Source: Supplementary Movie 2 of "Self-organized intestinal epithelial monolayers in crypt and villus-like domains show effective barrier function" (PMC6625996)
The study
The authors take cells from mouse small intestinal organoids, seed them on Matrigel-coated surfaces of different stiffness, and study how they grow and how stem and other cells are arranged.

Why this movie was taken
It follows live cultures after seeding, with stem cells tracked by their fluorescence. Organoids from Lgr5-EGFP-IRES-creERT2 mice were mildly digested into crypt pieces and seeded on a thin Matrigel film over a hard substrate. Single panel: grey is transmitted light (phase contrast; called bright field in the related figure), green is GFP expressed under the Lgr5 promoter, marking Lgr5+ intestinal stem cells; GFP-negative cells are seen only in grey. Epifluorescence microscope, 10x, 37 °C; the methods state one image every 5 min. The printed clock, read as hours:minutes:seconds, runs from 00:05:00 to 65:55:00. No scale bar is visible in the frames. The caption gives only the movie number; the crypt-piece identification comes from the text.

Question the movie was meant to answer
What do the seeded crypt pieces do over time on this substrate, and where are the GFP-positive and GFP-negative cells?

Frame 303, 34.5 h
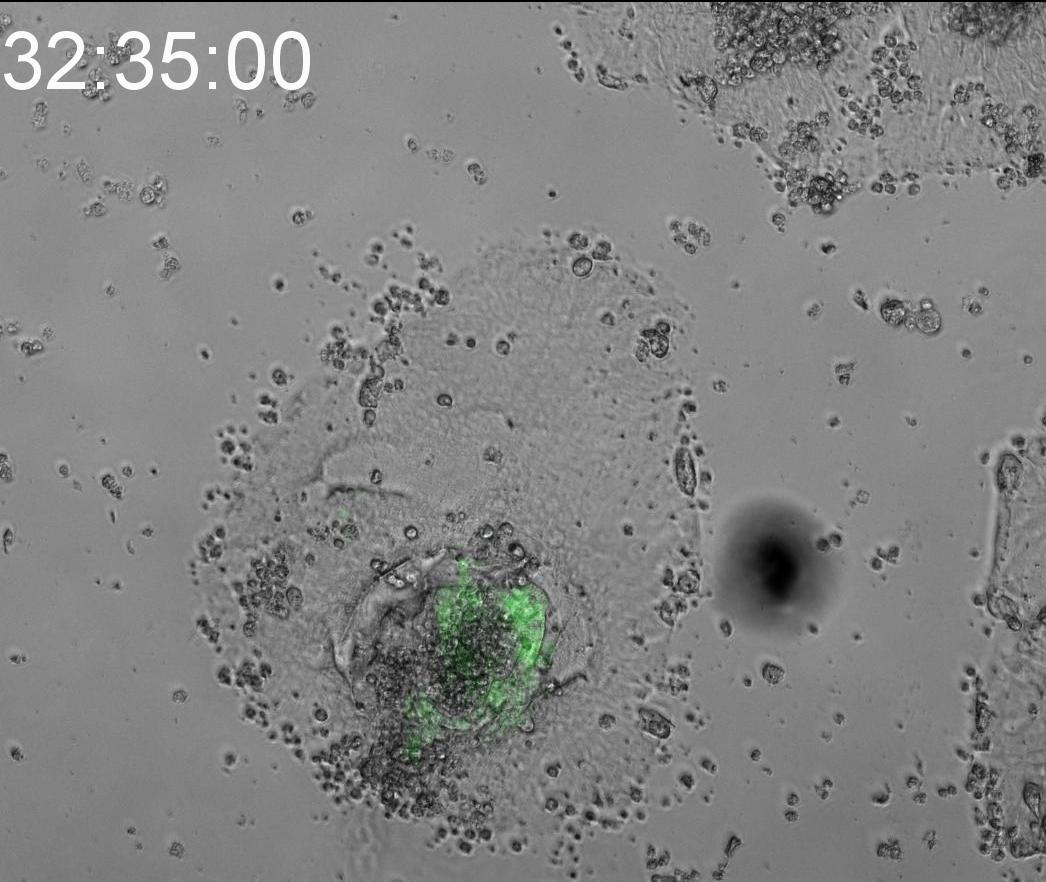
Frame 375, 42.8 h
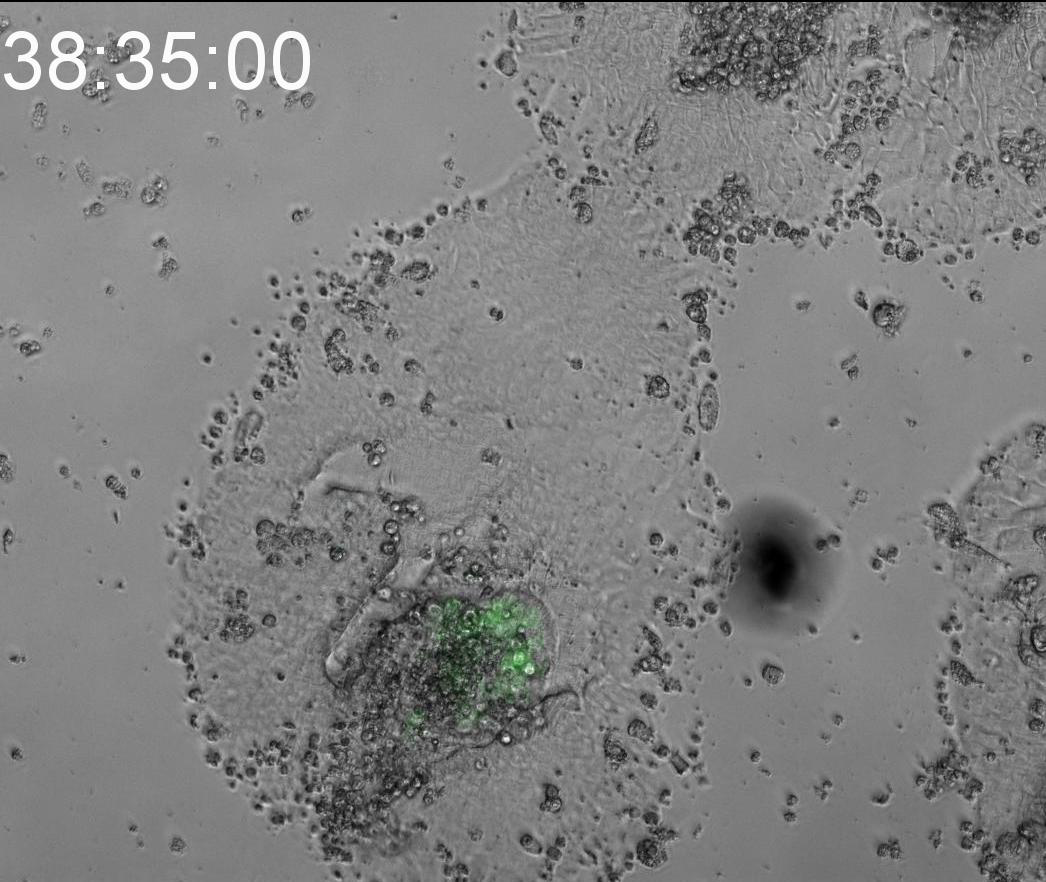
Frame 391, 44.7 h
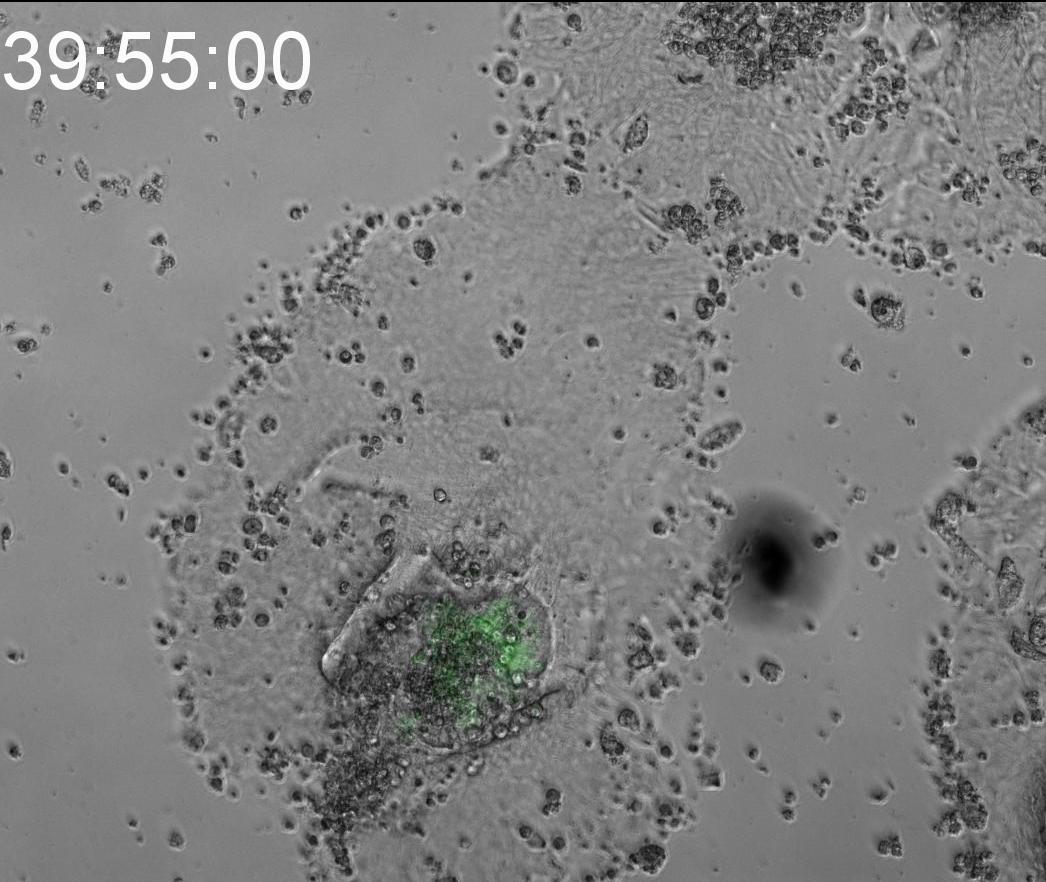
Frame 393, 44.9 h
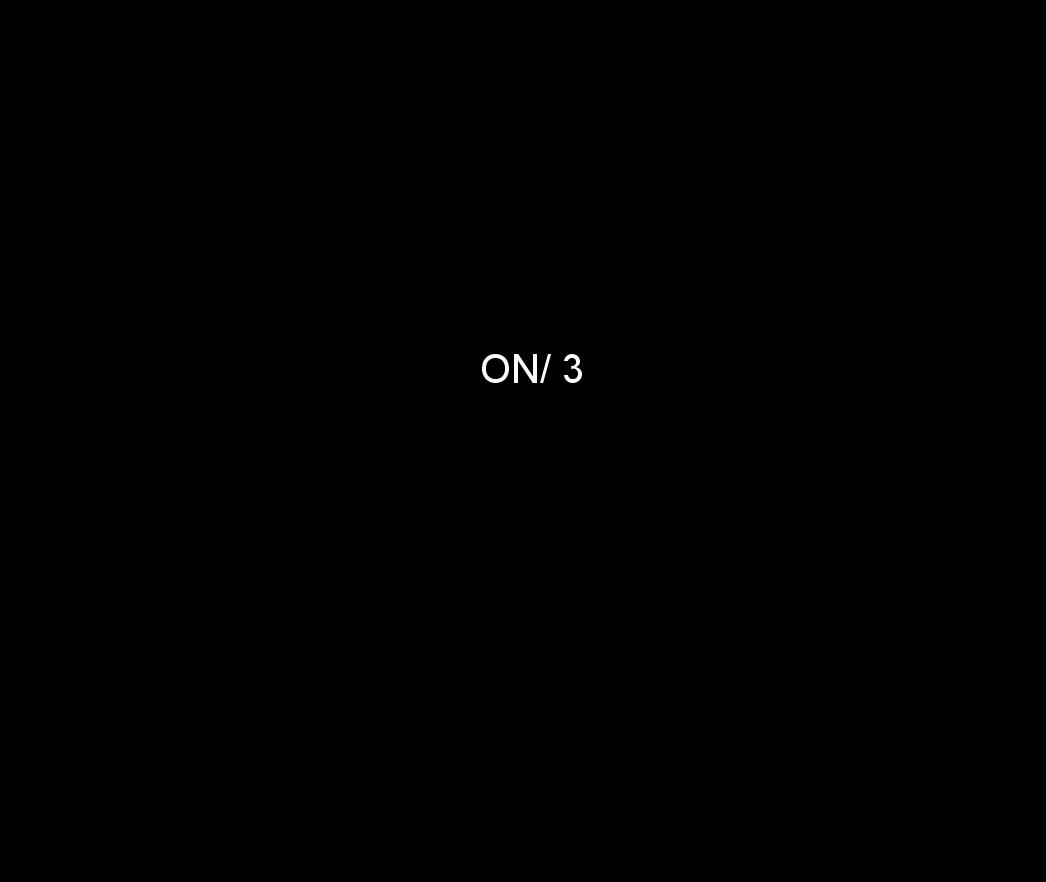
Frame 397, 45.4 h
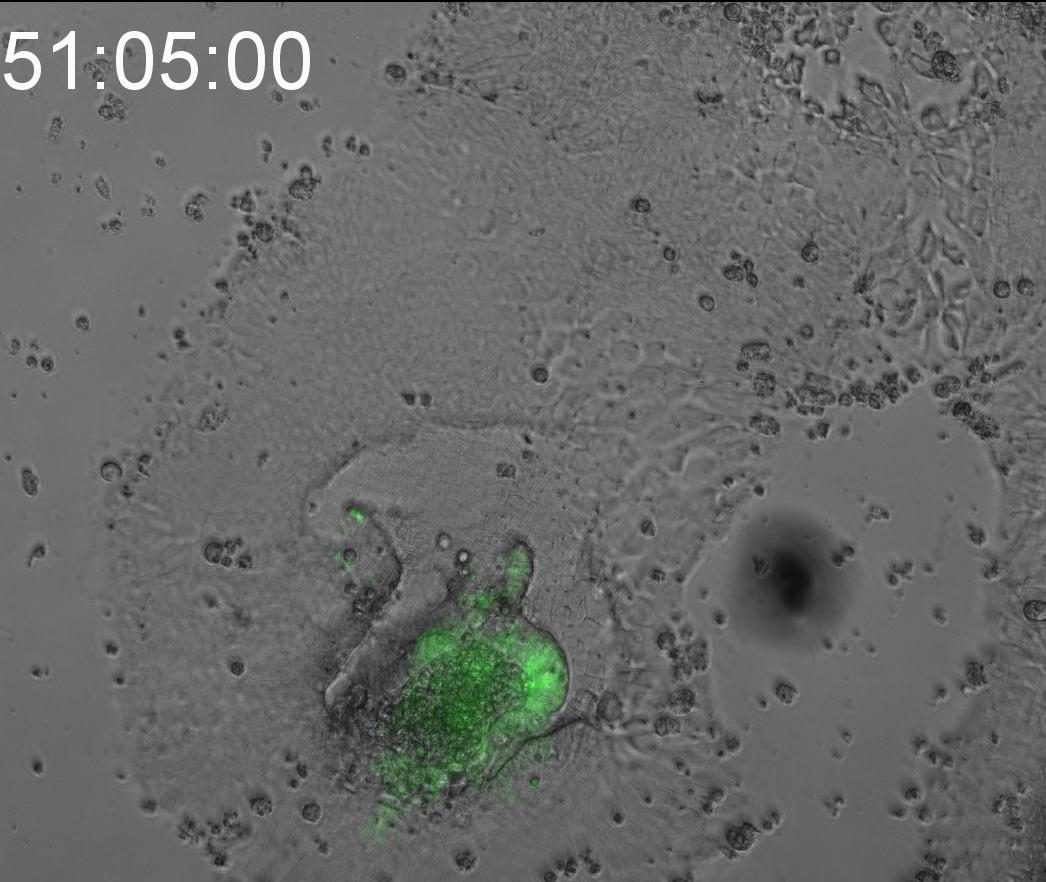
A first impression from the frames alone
The core switches within about 15 minutes to a sharply bordered, cell-packed cavity with a GFP crescent, then slowly reverts. Seen: between about 33:50 and 34:05, GFP veiling the centre gives way to a crescent on one side and a smooth border encloses the rounded cells. The state holds until about 35:45 and fades over roughly an hour, while the outer edge does not measurably move. The fast onset and slow loss are asymmetric. Inference: a thin GFP-positive roof may have snapped back from the cavity, the packed contents may have risen into view, or the tissue height may have changed. Lumen pumping and contraction are known in intestinal organoids, but neither is demonstrated here.

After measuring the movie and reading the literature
Stem-cell pocket widens fast, then slowly narrows
In one flattening mouse gut organoid, the stem-cell-rich pocket full of rounded cells appeared to widen within about 15 to 25 minutes and to narrow again over one to two hours; the cause is unknown and the full sequence was seen clearly once.

What cannot be tested comes first. This is one core in one single-plane movie, with no stack, focus log, luminal tracer or perturbation, so neither the cause nor a local change in height can be settled.

The first reader nevertheless saw something real. Between frames 318 and 321 (about 33:50 to 34:05) the dark, cell-packed centre of the Lgr5-rich core gains a smooth border and its rounded contents become individually visible, in grey alone. Outward motion accompanies it: core divergence is about five times its usual scatter, near a 3% linear expansion per frame in a synthetic test, while synthetic blur gives nothing. Dark area rises from 9-12 thousand to 17.5 thousand pixels within about 25 minutes and falls over one to two hours. Substrate debris keeps its sharpness and the frame shifts by less than a pixel, which argues against global refocusing.

Several measurements counsel caution. A monolayer control disc shows flow as large. Area and brightness are not independent. The bottom border was as sharp at other times, including during a contraction.

Three details of the finding change. The outer edge moves slightly, about 1-3 pixels. The shape of the green veil is unreliable, because colour is stored in 16-pixel blocks, although its average does move from centre to rim. And earlier outward pulses occur at about frames 244-253 and 281-283. Outward flow is thus seen in 3 of 3 pulses, green exchange in 2 of 3, and area growth with darkening in 1 of 3, so a repeating fast-open, slow-close cycle is not established. The pulse at 281-283 also lies next to a frame jump.

One earlier event deserves mention. At frames 249-254 a GFP-negative cyst touching the core collapses while the core widens. Fluid transfer, merging, or simple pull on a shared wall would all fit. It is 1 of 3 pulses, and nothing similar accompanies 318-321.

The best reading is a lumen that widens sideways quickly and closes slowly, at about 65%; local height change is the main rival. Roof rupture remains possible as a cause, but no tear or burst of cells is seen.

The source paper does not mention the event. Figure 2A, drawn from this movie, samples 30 and 40 h only, and the text and supplement describe refolding and spreading. Lumen inflation and collapse (PMC7903752), lumen fusion (PMC12238380) and volume-dependent crypt opening (PMC11999871) are known. What remains new is a single case with a different time order, and the closest paper on intestinal organoids could not be opened.

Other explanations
1. Local height change of contents or dome through a fixed focal plane: about 25%. For: cells become resolved and darker; area is threshold-linked; border sharpness does not follow widening elsewhere. Against: outward wall displacement at several sides and 1-3 px shift of the outer arc.
2. Microscope focus or stage change: about 7%. Against at 318-321: debris and fold sharpness flat, shift <1 px, change confined to core. Not excluded as a contributor at 282-284.
3. Roof rupture and retraction (first reader), as the cause of widening: about 20%. For: green leaves centre, rim brightens. Against: no visible tear or burst of cells; centre green returns; an earlier similar green exchange at 282-285.
4. Osmotic inflation then rupture: about 10% as cause. Known order is slow swelling, sudden collapse; here the order is reversed in the one clean event.
5. Compression artefact as whole cause: about 3%; the event is in the grey. It does corrupt green shape.

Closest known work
Nearest opened: PMC7903752, repeated inflation, sudden collapse and re-expansion plus lumen fusion in 3D epithelial organoids; same kind of lumen size change, other organs, opposite time order. PMC12238380 (opened): neighbouring lumens fuse by junction breakage, within minutes under forced inflation; MDCK, pancreatic and epiblast. PMC11999871 (opened): intestinal crypt opening depends on lumen volume and actomyosin, 15-30 min feedback; induced inflation. PMC8419000 (Tallapragada 2021, inflation-collapse in intestinal organoids, seen in a reference list; could not be opened) is probably closest and untested. Left as new: one example, in a core spreading to a monolayer, of quick apparent opening and slow closing.

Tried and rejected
Whole-region frame differences and sharpness showed no event because texture noise dominates. Per-frame green maps rejected for shape (16-px chroma blocks). Border-gradient score kept only for the bottom arc at this event, since it is as high at other times. Flow alone rejected as proof: a control disc reaches a 3-frame sum of 138. My earlier claim of repeated fast-open, slow-close cycles is withdrawn: only 1 of 3 pulses shows area rise and a clean asymmetry. Neighbour fluid transfer as a general trigger rejected (1 of 3). Session 3 viewed as stills only; session 1 not measured.

